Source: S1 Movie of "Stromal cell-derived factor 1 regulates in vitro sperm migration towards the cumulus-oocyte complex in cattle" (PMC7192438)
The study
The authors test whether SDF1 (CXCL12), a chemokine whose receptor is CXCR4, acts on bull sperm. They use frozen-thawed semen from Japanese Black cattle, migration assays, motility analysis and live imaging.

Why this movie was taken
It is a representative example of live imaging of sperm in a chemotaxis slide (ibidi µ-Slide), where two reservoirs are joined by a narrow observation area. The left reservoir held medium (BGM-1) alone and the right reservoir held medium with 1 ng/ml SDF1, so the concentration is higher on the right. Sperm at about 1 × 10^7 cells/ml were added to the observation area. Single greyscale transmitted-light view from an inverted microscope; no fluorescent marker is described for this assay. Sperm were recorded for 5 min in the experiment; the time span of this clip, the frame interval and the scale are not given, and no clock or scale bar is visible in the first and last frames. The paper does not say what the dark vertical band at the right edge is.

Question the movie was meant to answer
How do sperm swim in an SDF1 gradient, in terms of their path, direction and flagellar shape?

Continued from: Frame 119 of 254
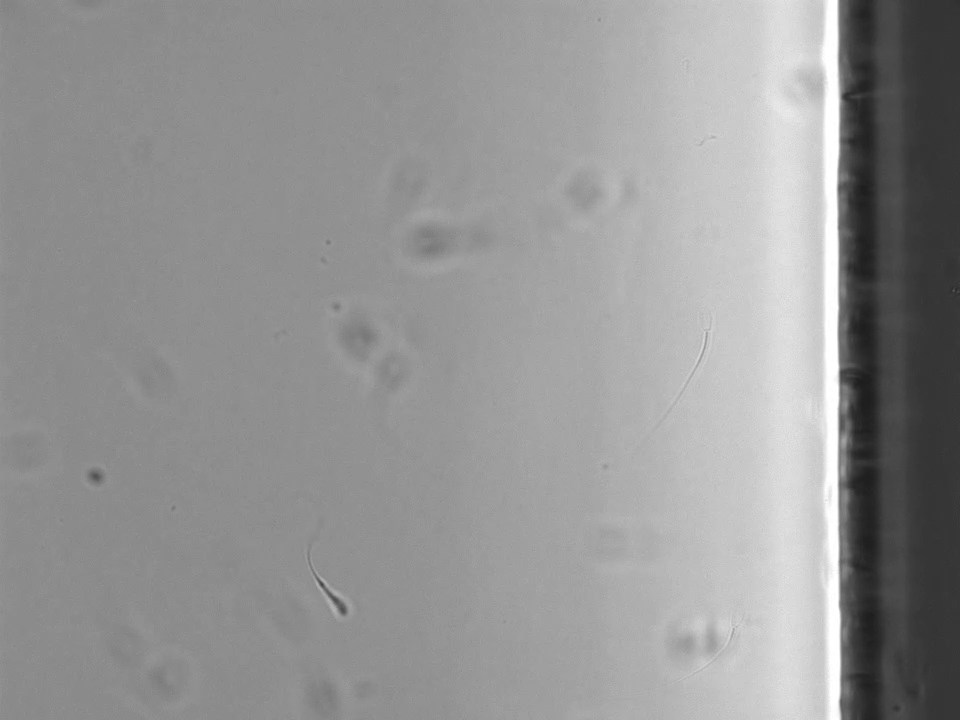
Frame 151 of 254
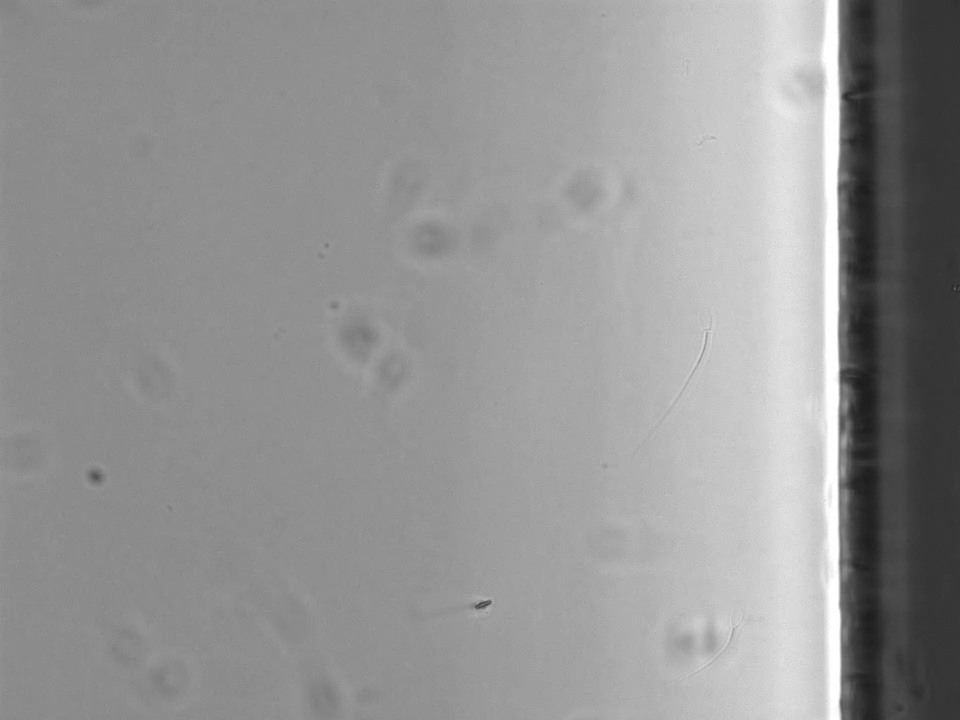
The swimming sperm now turns toward the SDF1 side and, for the first time, keeps that heading, gaining about six head-lengths, nearly all of it up the gradient. It first foreshortens, then its head points across the gradient with the flagellum arched behind the midpiece. As that arch gives way to a shallow S, the head swings to face SDF1. This looks like a turn followed by a run: large dynein-driven bends probably reorient the cell, then a more balanced beat propels it.

During the run the tail lies alternately on either side of the swimming axis, through alternating bends or rolling. Most of the gain comes early. From about frame 142 the head nearly stalls: it points obliquely away once, then across, then toward SDF1 again, often foreshortened, so thrust is probably going back into turning.

This is the best hint of attraction so far, but one persistent random run could look the same. The blurred sperm above becomes rounder without advancing, probably tilting end-on. Loose particles drift by much less than a head-length, so flow did not carry the swimmer.

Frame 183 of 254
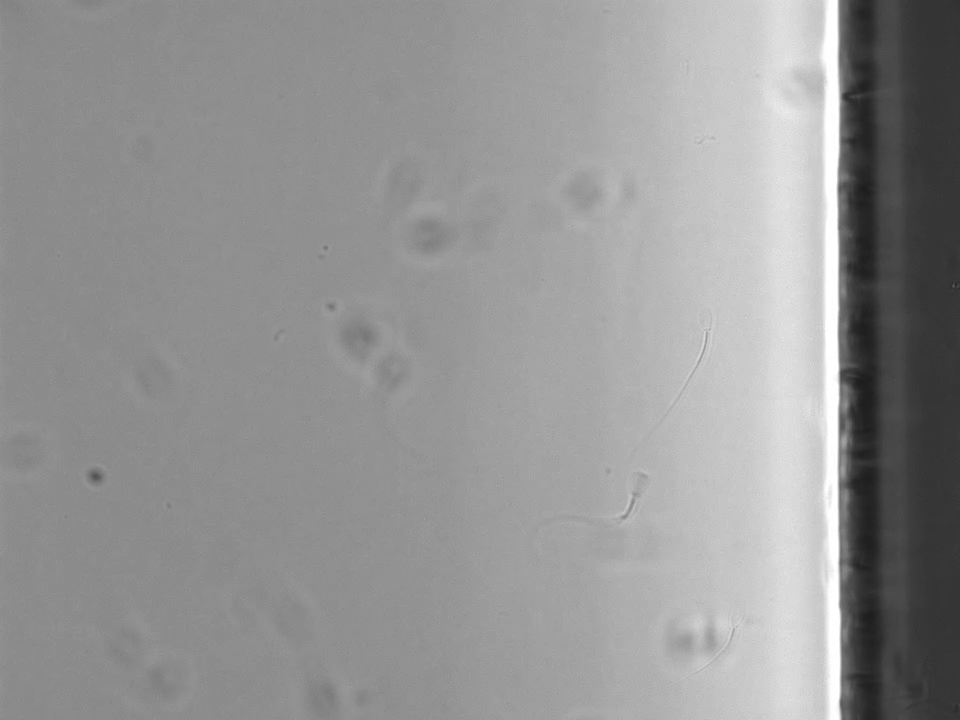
The swimming sperm resumes its advance up the gradient after a pause, on a fairly straight oblique track about which its head swings widely. The cell first stays nearly in place, often folded or foreshortened, so the stall was a brief turn rather than lost motility. The tail then extends behind a head facing obliquely toward SDF1, and the heading alternates between toward SDF1 and mostly across the gradient. The head gains about six and a half head-lengths toward SDF1 and more than five across. The flagellum bends almost at right angles behind the midpiece, then opens into a deep J and sharpens again with the apparent bend side reversed. Large dynein-driven bends probably swing the head on each cycle while rolling averages them into a steady direction.

A second motile sperm enters inside the dark band from about frame 162, with a broad head and a lashing tail. It swims about four head-lengths away from SDF1, to the near edge of the band, by about frame 177. Fluid therefore continues under or over the band, and swimming up the gradient is not common to every motile cell here.

Holding a favourable direction strengthens the hint of attraction for the first cell, but the second weakens any general claim; persistent random swimming or surface guidance remains possible. Loose particles barely shift, so flow is not carrying the swimmer.

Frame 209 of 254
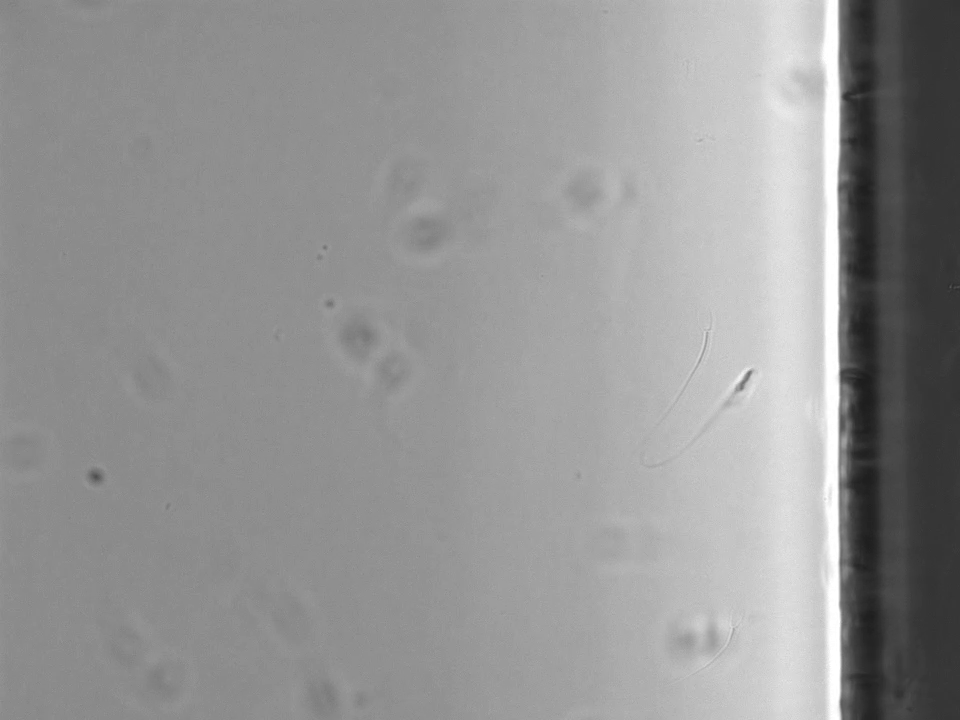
The swimming sperm keeps working its way toward SDF1 on much the same oblique line while its head swings from side to side. Its head once tips obliquely away, with the flagellum folded almost into a hairpin behind the midpiece, then faces the SDF1 side as the tail arches and trails steeply behind. Sharp bends keep recurring between curved and nearly straight tails, the last with the head driven well forward. The cell's average course does not reverse during the wrong-way tip, so that was a posture within the swing rather than an error that the cell corrected. The head's broad and thin views show that it still rolls.

The head gains about five head-lengths toward SDF1 and as much across, which fits attraction, but chance persistence could look the same. The swimmer crosses the tail of the motionless sperm without visibly moving it, so that cell is probably stuck down or at a slightly different depth. Both are in near focus, so surface guidance remains possible.

The second motile sperm lashes its tail near the band's near edge without crossing into the bright area, then blurs from about frame 203 as it leaves the focal plane. It makes no headway toward SDF1. Loose particles move far less than the swimmer, again excluding flow.

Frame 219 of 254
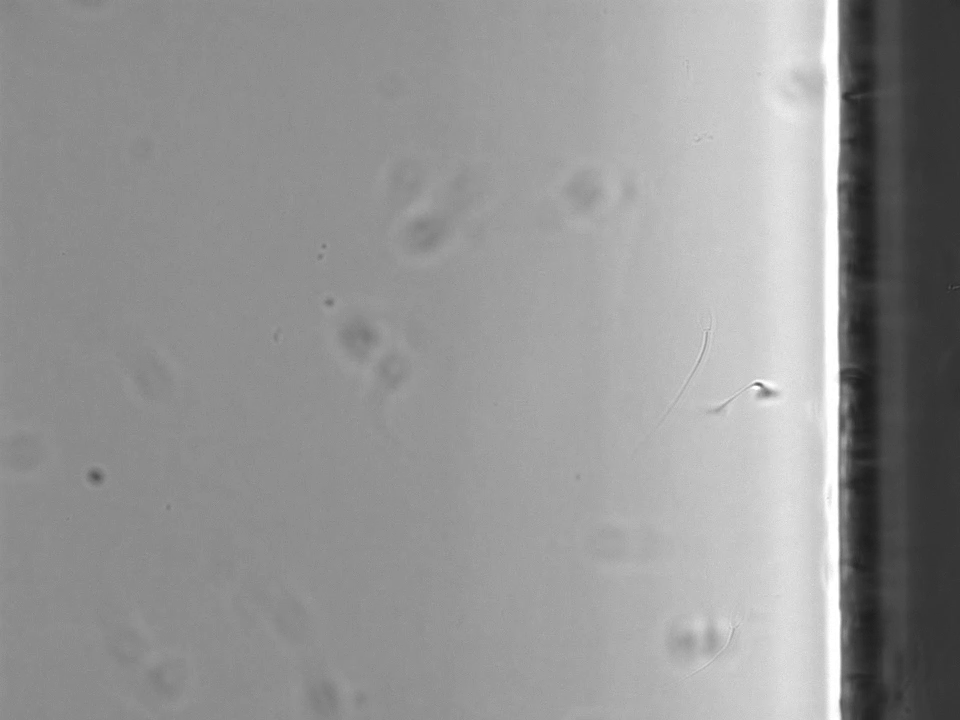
The swimming sperm keeps gaining on SDF1 at much its earlier pace, but it has almost stopped moving across the gradient, so its course bends to run nearly straight up it. It first holds an oblique heading with the flagellum bent behind the midpiece, then straightening and bending again. It then extends almost straight, directly facing SDF1, and its head reaches nearly two head-lengths farther up the gradient. Next the head swings across above a sharp bend and back, and finally the cell foreshortens into a hook, which draws the head slightly behind that peak. Broad and thin head views still alternate, so it keeps rolling.

The cell as a whole advances by about one and a half head-lengths. The closing hook is therefore a posture, and dynein-driven bends are still yielding net thrust while they swing the head. A course that turns into the gradient is what attraction would predict, but one such bend could arise by chance.

The blurred sperm above tilts slightly without advancing. The second motile sperm, now out of focus inside the band, keeps rocking near the near edge.

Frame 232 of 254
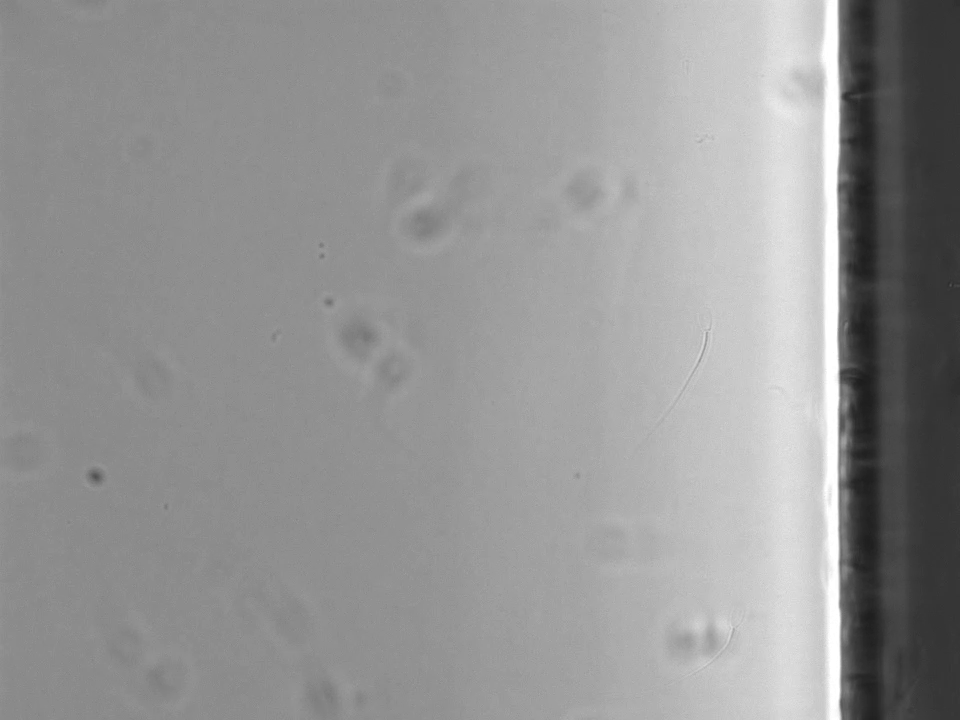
The swimming sperm continues up the gradient and crosses the edge of the dark band on the SDF1 side. From its folded posture it extends to face SDF1, with the flagellum in a full S; two opposite bends at once suggest that dynein-driven waves still travel down the tail. A sharp bend behind the midpiece then swings the head across the gradient, alongside the edge, before it faces SDF1 again. After foreshortening and an oblique turn, the midpiece lies across the edge with the head outline faintly visible just inside the band. By the last view only traces of the front of the cell show there, while a faint curve of distal flagellum remains on the near side.

The cell is therefore passing over or under the band rather than stopping at it, as expected from the other sperm already swimming there. Keeping this course fits attraction, but surface guidance or chance persistence remains possible.

The blurred sperm above shifts slightly across the gradient and looks a little longer, probably from tilting. The second motile sperm, still blurred, moves along the band toward the edge of the view. The sperm in the bright area stay put.

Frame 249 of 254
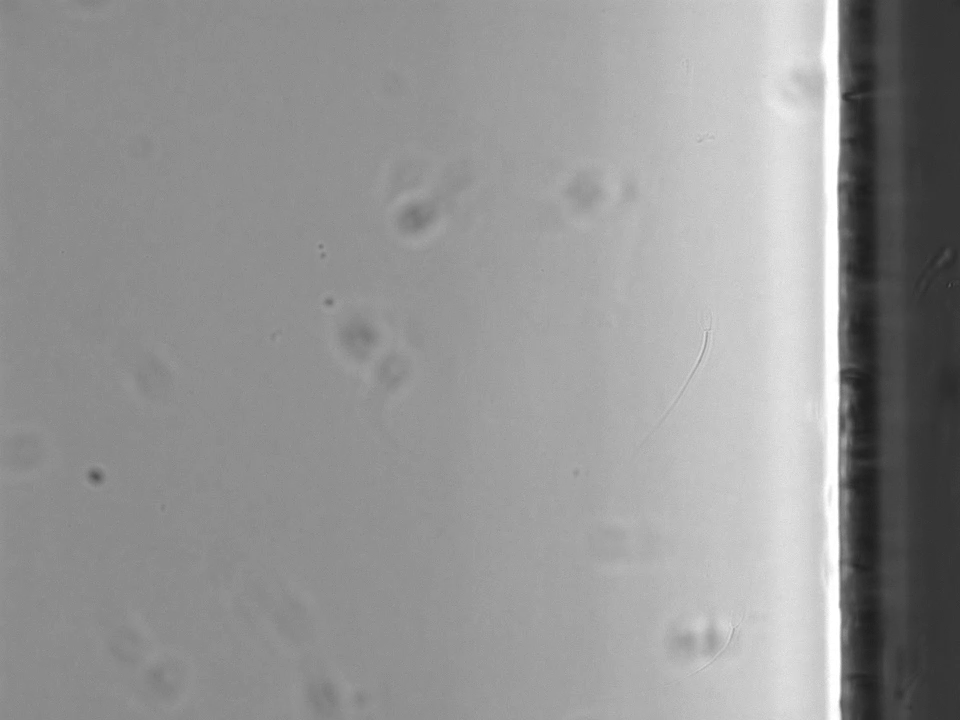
The swimming sperm carries on into the dark band, so the band is not a barrier at the depth where it swims. Its head appears inside first, pointing up the gradient and nearly three head-lengths past the edge, while a thin line of tail still lies on the near side; the tail then follows it across. The band is probably an optical shadow of chamber structure over or under fluid.

Inside, the cell points obliquely toward SDF1, then foreshortens into a small compact head and swings across the gradient, with little further gain for a while. Its outline also grows softer and its contrast inverts, so it is probably changing depth. Toward the end it moves forward again, the broad head leading and the tail trailing, to finish roughly five head-lengths beyond the edge. Strong bends and rolling thus continue, and its bias still fits attraction, but one track without a gradient-free control cannot exclude chance or surface guidance.

The second motile sperm has left the view after making no net gain toward SDF1. A blurred body, perhaps another out-of-focus cell, has come into view at the SDF1-side margin. The blurred sperm above stays elongated with only a slight shift; the others in the bright area remain still.

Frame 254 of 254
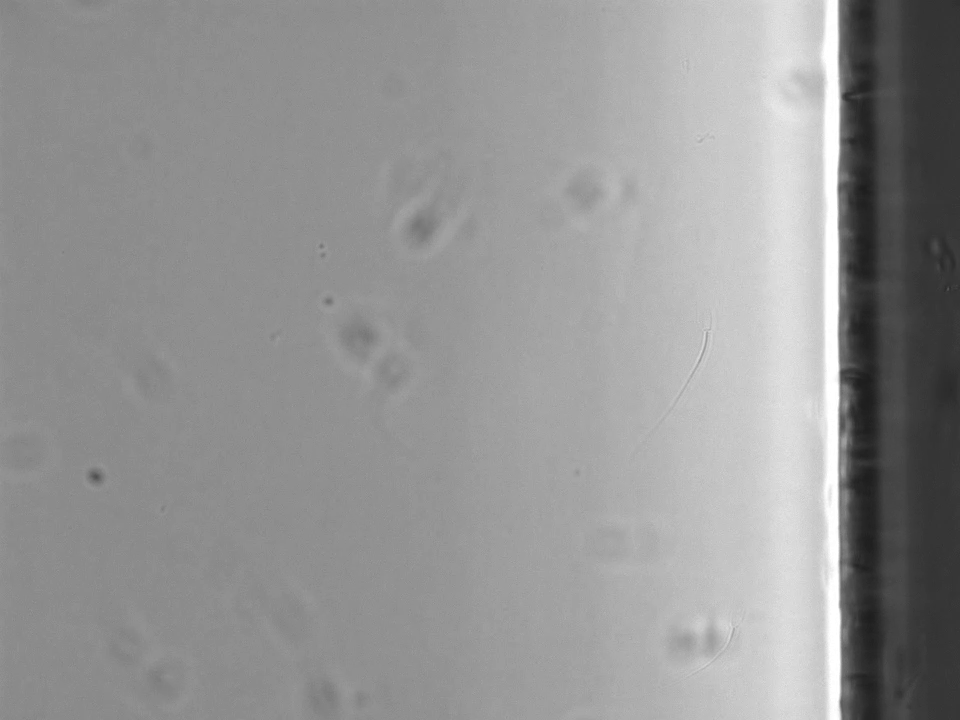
The swimming sperm ends the clip by turning again rather than advancing, holding the ground it has gained inside the dark band. It first lies obliquely, head toward SDF1, then swings steeply across the gradient and shortens into a compact, hooked form. Its final position along the gradient is almost unchanged. Strong dynein-driven bending with some tilt through depth probably explains this, as in its earlier pauses, and no retreat is visible.

Across the clip, this one cell changed from regular gyration with a drift away from SDF1 to rolling, sustained swimming that carried it toward SDF1. That would fit CXCR4 signalling altering flagellar bending through calcium, but neither receptor activity nor calcium is seen here. The only other sperm seen to swim went the opposite way and then left the view, and the rest did not migrate, so the movie illustrates possible chemotaxis without separating it from chance or surface guidance.

The blurred sperm above swings to a steeper angle and shifts slightly across the gradient, still consistent with pivoting; the others stay put.

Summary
Bull sperm swim by dynein-driven bending of the flagellum: bends that spread down the tail give thrust, while large one-sided bends turn the head. No clock is visible and about one frame in eight repeats its predecessor, so frame numbers give order, not exact time. From frames 1 to about 98, one sperm near focus folds, extends and tilts, its head gyrating in one rotational sense. It stays almost in place until about frame 24, then drifts about five head-lengths away from SDF1 by about frame 79. From about frame 108 the gyration gives way to travel, first across the gradient (98–119), then toward SDF1 (by 142). After a pause to turn (142–157) it follows a fairly straight oblique course up the gradient, its head swinging widely, bends more directly toward SDF1 (209–219), crosses into the dark band (about 230) and ends turning there. A second motile sperm enters inside the band at about frame 162, swims about four head-lengths away from SDF1, thrashes at the near edge, blurs and leaves by about frame 240. One blurred sperm pivots without migrating, and the other cells in the bright area hold position. Loose particles drift less than half a head-length, which excludes bulk flow as the carrier. CXCR4 signalling and calcium are not visible.

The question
The movie answers this partly. One sperm takes an indirect path: it gyrates and drifts away (1–98), crosses the gradient (98–119), then covers nearly 30 head-lengths toward SDF1 from its farthest point. Its average course is much smoother than its head, which swings to either side throughout. Its flagellum folds sharply behind the midpiece both while gyrating and while advancing, so sharp bends do not mark turns; the clearest difference is that the head stops going full circle. Rolling is visible in both phases and distorts apparent shape. The sustained direction fits attraction, but the only other swimming sperm first moved away from SDF1. Two tracks without a gradient-free control cannot separate chemotaxis from chance, chemokinesis or surface guidance.

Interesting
1. The same sperm changes from regular gyration to persistent travel around frame 108. In bovine sperm, rolling turns an asymmetric beat from circling into progress (PMC8387022), and loosely tethered mouse sperm can detach spontaneously (PMC4354980), so this need not be a response to SDF1. In a model for human sperm, a rising attractant suppresses turns (PMC3233563), which would also fit. I am confident of the change, not its cause. High-speed calcium imaging with uniform SDF1, no SDF1 and the CXCR4 blocker AMD3100 could separate these.

2. The flagellum repeatedly folds just behind the midpiece and reopens. This region may act as a steering hinge, or be weakened by freezing; a rigid distal midpiece reflex is unlikely. I am fairly confident the bend is reversible. CXCR4 has been described in the midpiece and flagellum in cattle (PMC7826865), so a local action is possible but untested here. Compare curvature in fresh and frozen-thawed sperm, with and without SDF1, using three-dimensional high-speed imaging.

3. Two sperm swim, and they travel in opposite directions along the gradient, while most cells do not move. Responsiveness may be limited to a subset, as with capacitated human sperm (PMC3233563), or the directions may be chance. The difference is clear, its cause uncertain. Tracking many motile sperm in SDF1 and medium-only slides, followed by viability, CXCR4 and capacitation staining, would test this.

